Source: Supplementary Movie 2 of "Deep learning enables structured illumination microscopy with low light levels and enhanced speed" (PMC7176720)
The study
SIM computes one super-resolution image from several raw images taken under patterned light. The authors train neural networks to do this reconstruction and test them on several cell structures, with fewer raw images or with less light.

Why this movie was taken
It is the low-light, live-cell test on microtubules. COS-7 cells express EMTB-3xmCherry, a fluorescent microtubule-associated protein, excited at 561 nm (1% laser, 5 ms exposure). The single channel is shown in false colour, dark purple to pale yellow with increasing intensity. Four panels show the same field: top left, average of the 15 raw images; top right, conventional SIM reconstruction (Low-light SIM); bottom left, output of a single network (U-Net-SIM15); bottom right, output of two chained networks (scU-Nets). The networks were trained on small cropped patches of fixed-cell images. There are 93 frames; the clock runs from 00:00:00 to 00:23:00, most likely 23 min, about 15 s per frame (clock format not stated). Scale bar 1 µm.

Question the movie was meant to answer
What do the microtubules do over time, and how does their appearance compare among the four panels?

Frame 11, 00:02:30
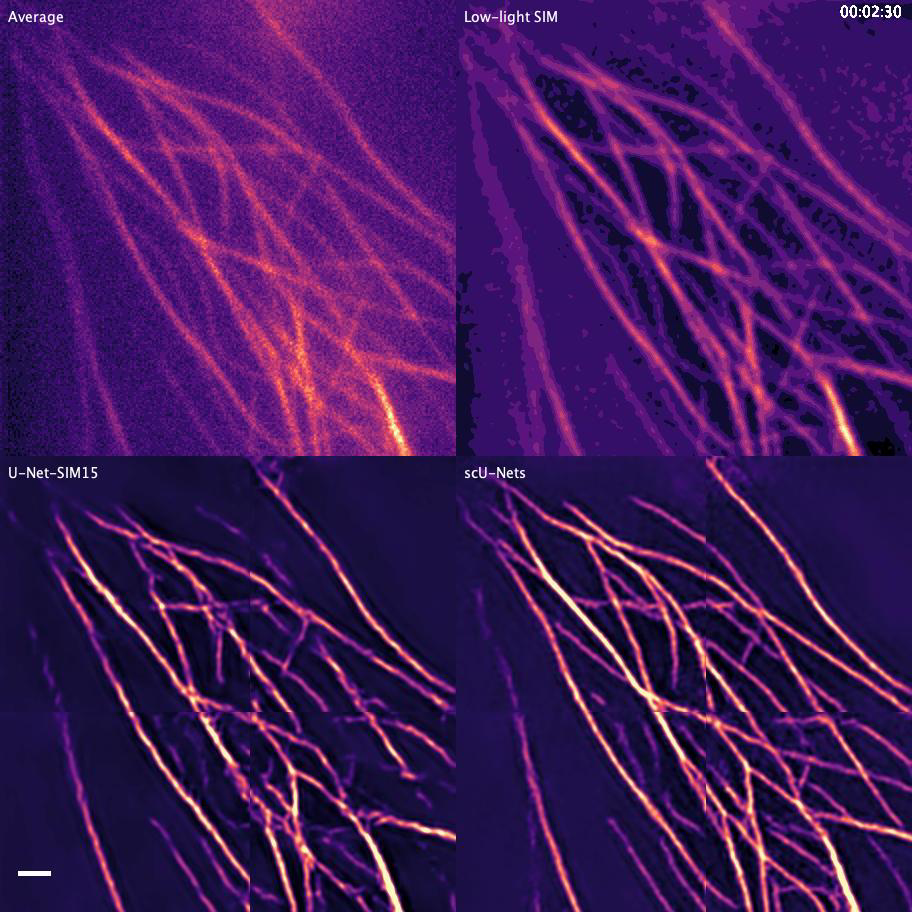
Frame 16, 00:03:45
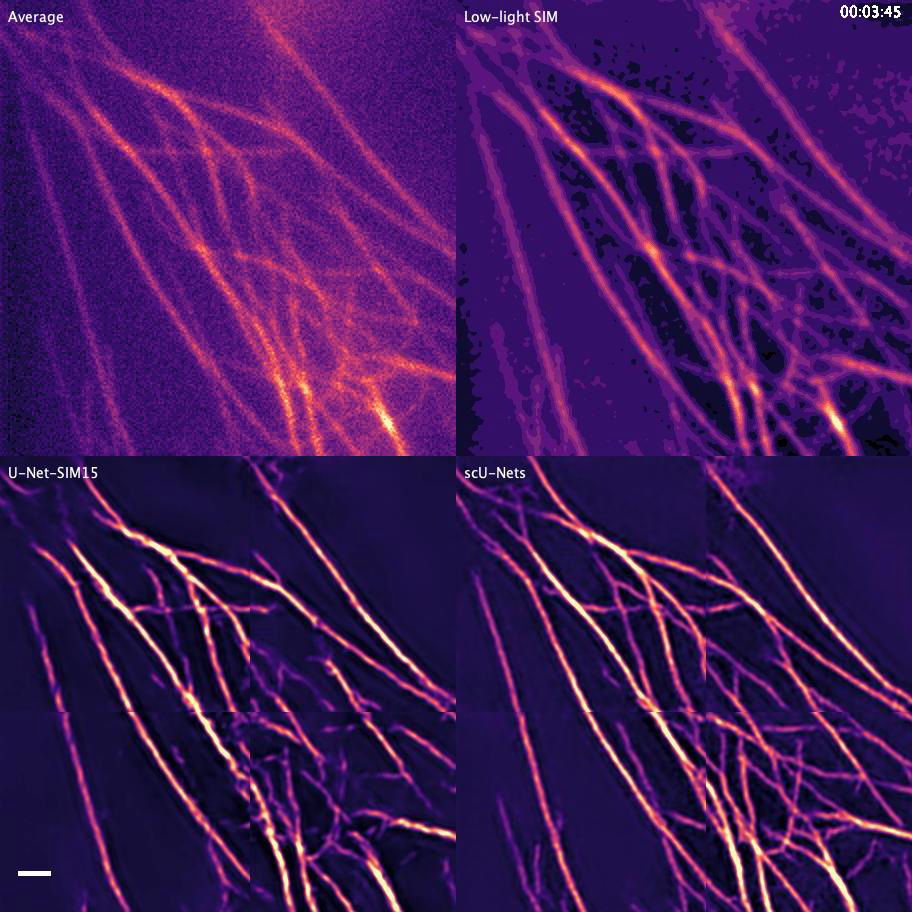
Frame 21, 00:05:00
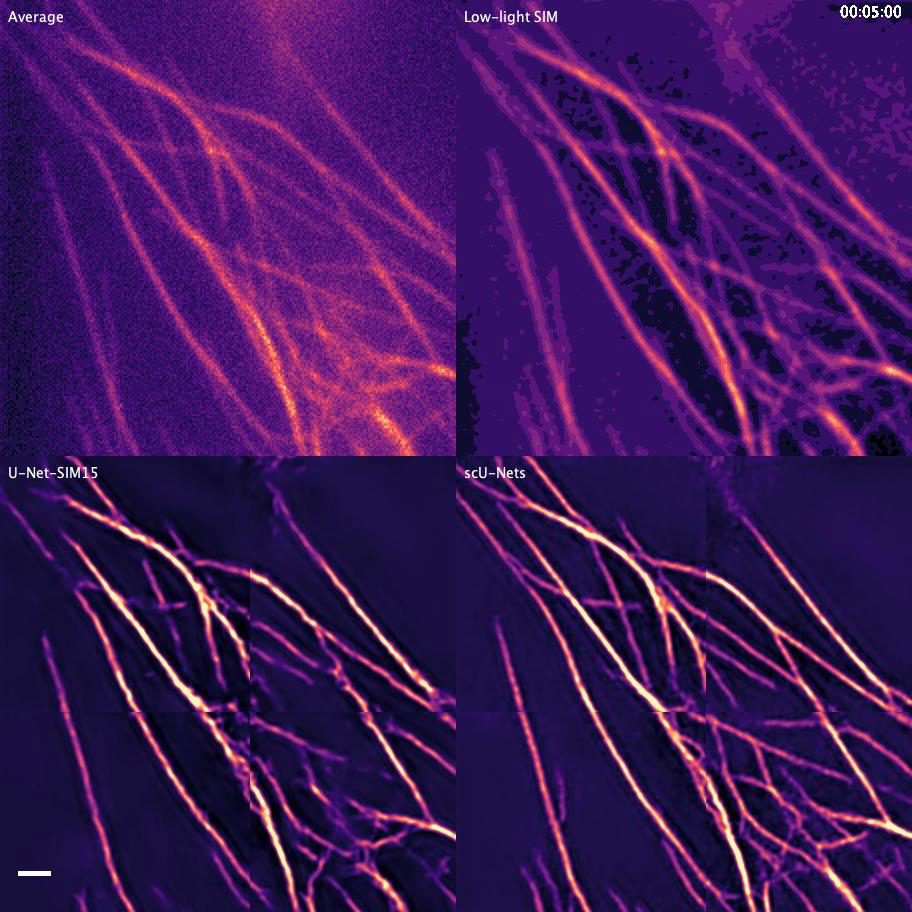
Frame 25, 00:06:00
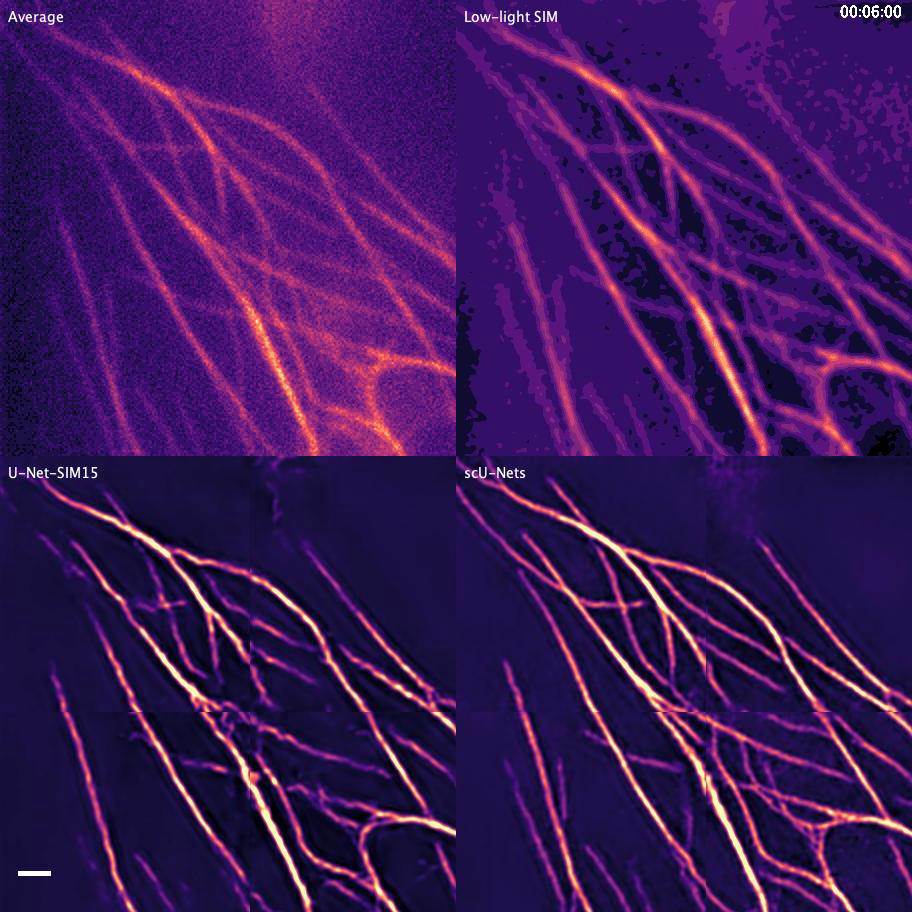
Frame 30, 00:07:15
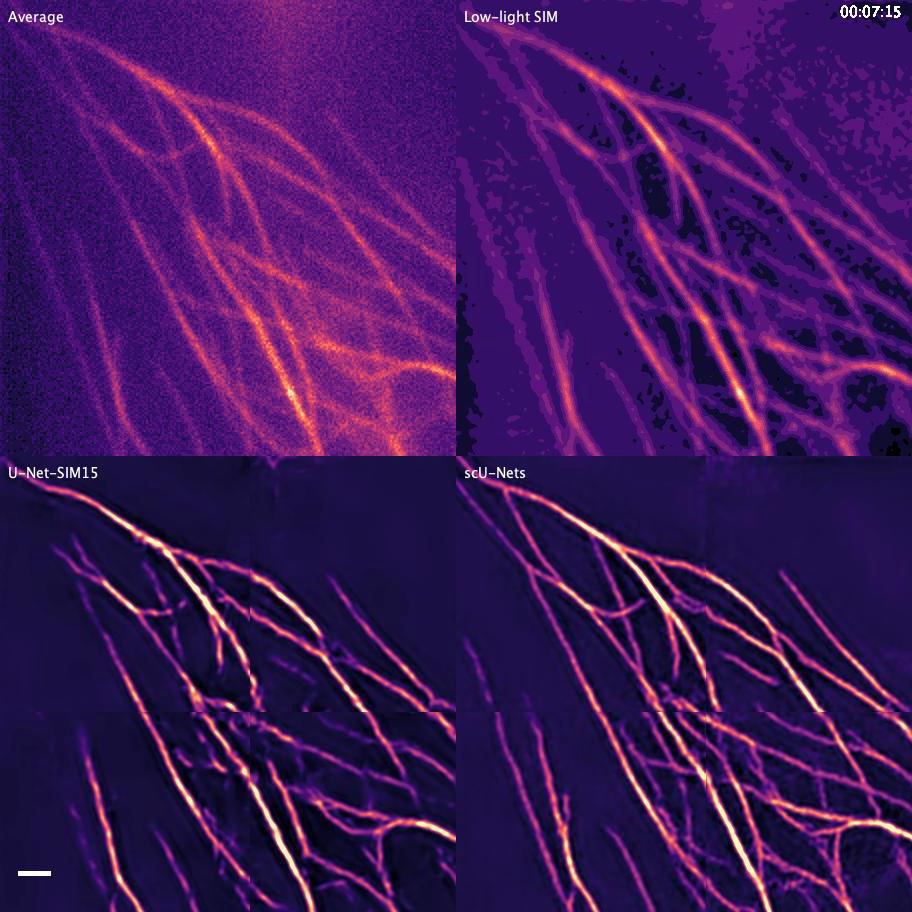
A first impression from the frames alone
Sharply bent or crosswise microtubule links keep recurring in one small patch of cytoplasm. Seen: a crosswise microtubule spans this gap early on. It bows into a U by 07:15, a cup occupies the gap from about 09:00 to 10:45, a curved link from 13:15 to 17:45, and an arch or hook from 19:00 to 19:30. A crosswise strand is present again after that. Several of these shapes are also visible in the average or low-light SIM. Outside the lower-right corner, most neighbouring microtubules stay gently curved. Inference: the site may persist while the polymers turn over, for example a patch of anchored dynein, an organelle or ER junction tethering microtubules, or a local actin structure. The notes treat each bend as a separate event. A fixed bending hotspot would be a different explanation.

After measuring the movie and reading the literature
Microtubules bend in one gap; hotspot unproven
In one living cell, about four microtubules in turn bridged and bent across the same small gap between two microtubule bundles, but the bends sit up to 2.6 µm apart and tests for a special bending site give mixed answers.

Two tests decide against a firm answer and come first. No co-label or inhibitor exists, so the cause of bending cannot be tested here. And the clustering test is mixed: counting each bend once, 0 of 8 detector settings show clustering within 1 µm, but 3 of 8 do within 1.5 µm (p 0.005, 0.024, 0.045), all when an interrupted bend counts more than once. An earlier event-centred scan gave 0 of 16, the first setting 0.027 and 0.008, and crosswise events 0.23 and 1.0. Planted clusters of five were found in 75-100% of trials, clusters of three in only 16-37%. The sample is one gap in one cell, with about four filaments.

What is seen is sound. The bent links appear in the raw average and low-light SIM, not just the network panels. One link is nearly straight at frames 14-28 and a U by frames 37-41, at 0.59-0.75 per µm. Its left end then comes free and the stub shortens from 2.2 to about 1 µm in 75 s while mostly straightening. Its identity through frames 32-36 is by eye. A second strand appears from below at frame 49 while the stub is still there, and bows after reaching the upper strand. A third makes the arch from frame 66; a fourth oblique strand is present from about frame 77. Bend centres lie up to 2.6 µm apart. The patch is near the 96th percentile for bent fraction, below the lower right.

The simplest reading, inferred, is geometric: two bundles leave an open wedge, and whatever bridges it runs crosswise and is easily seen. The contacts of the first link did not move together: their distance was 2.0-2.1 µm before and 2.2-2.4 µm in the U, while the length between them grew by about 0.8 µm. So length entered the gap; growth, sliding or peeling from the track cannot be told apart. Straightening began at frame 42, slightly before a free end was clear, so elastic release is only consistent.

An unseen organelle remains a rival, since Movie 1 has stable rounded loops; Movie 3 could not be tested. The source passages and figures opened do not treat this bending, and Fig. 3b follows another microtubule. Bends that form against pinning points and relax are known (PMC4790857), and these curvatures are ordinary for cells (PMC9719553). What remains new is only a possible recurrence in one gap, unproven.

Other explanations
Unlabelled organelle or other obstacle in the gap, about 17%. For: Movie 1 has stable rounded loops; A's U and the later arch border an empty area. Against: A is straight across the same gap at f14-28 and B crosses it. Untested: no organelle label.
Fixed tether or anchored motors, about 13%. For: 1.5 µm clustering in some settings. Against: A's apex moves about 1 µm; bends up to 2.6 µm apart. Untested: no dynein, ER or actin label, no inhibitor.
One filament throughout, about 7%. Against: A is a stub at f49 while B is separate in the same frame.
Network or display artefact, about 3%: links are in the raw average.

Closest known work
PMC4790857, opened, nearest: in LLC-PK1 cells bends form by dynein-dependent transport of segments toward pinning points lasting typically under 1 min, and relax on release. Same: micrometre bends away from an obvious edge that later relax. Different: pins lie along one filament; here A is bowed for over a minute and no transport marks exist. Left as new: only possible recurrence of several filaments in one gap, n=1 and unproven.
PMC9719553, opened: cites mean curvature 0.39 per µm (SD 0.53) in fibroblasts and breakage near 1.4-1.5. A's 0.59-0.75 is within that ordinary spread.
PMC11697242, opened: average local curvature is nearly independent of actin and vimentin; no recurrence analysis.

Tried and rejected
Skeleton curvature map missed the visible U; dropped. First arc map used the wrong colour table and was rerun. Free traces at f28 and f30 followed other bundles; redone in a corridor. Curvature at f48-49 rises to 0.73-1.09 per µm, against straightening, but the stub is then under 1.4 µm and the trace unreliable. My earlier statement that no setting reached 0.05 was too strong: it depended on event-centred scanning. My earlier idea that the contacts approach is dropped. Shortening of about 1 µm/min may be depolymerisation or sliding into the bundle.

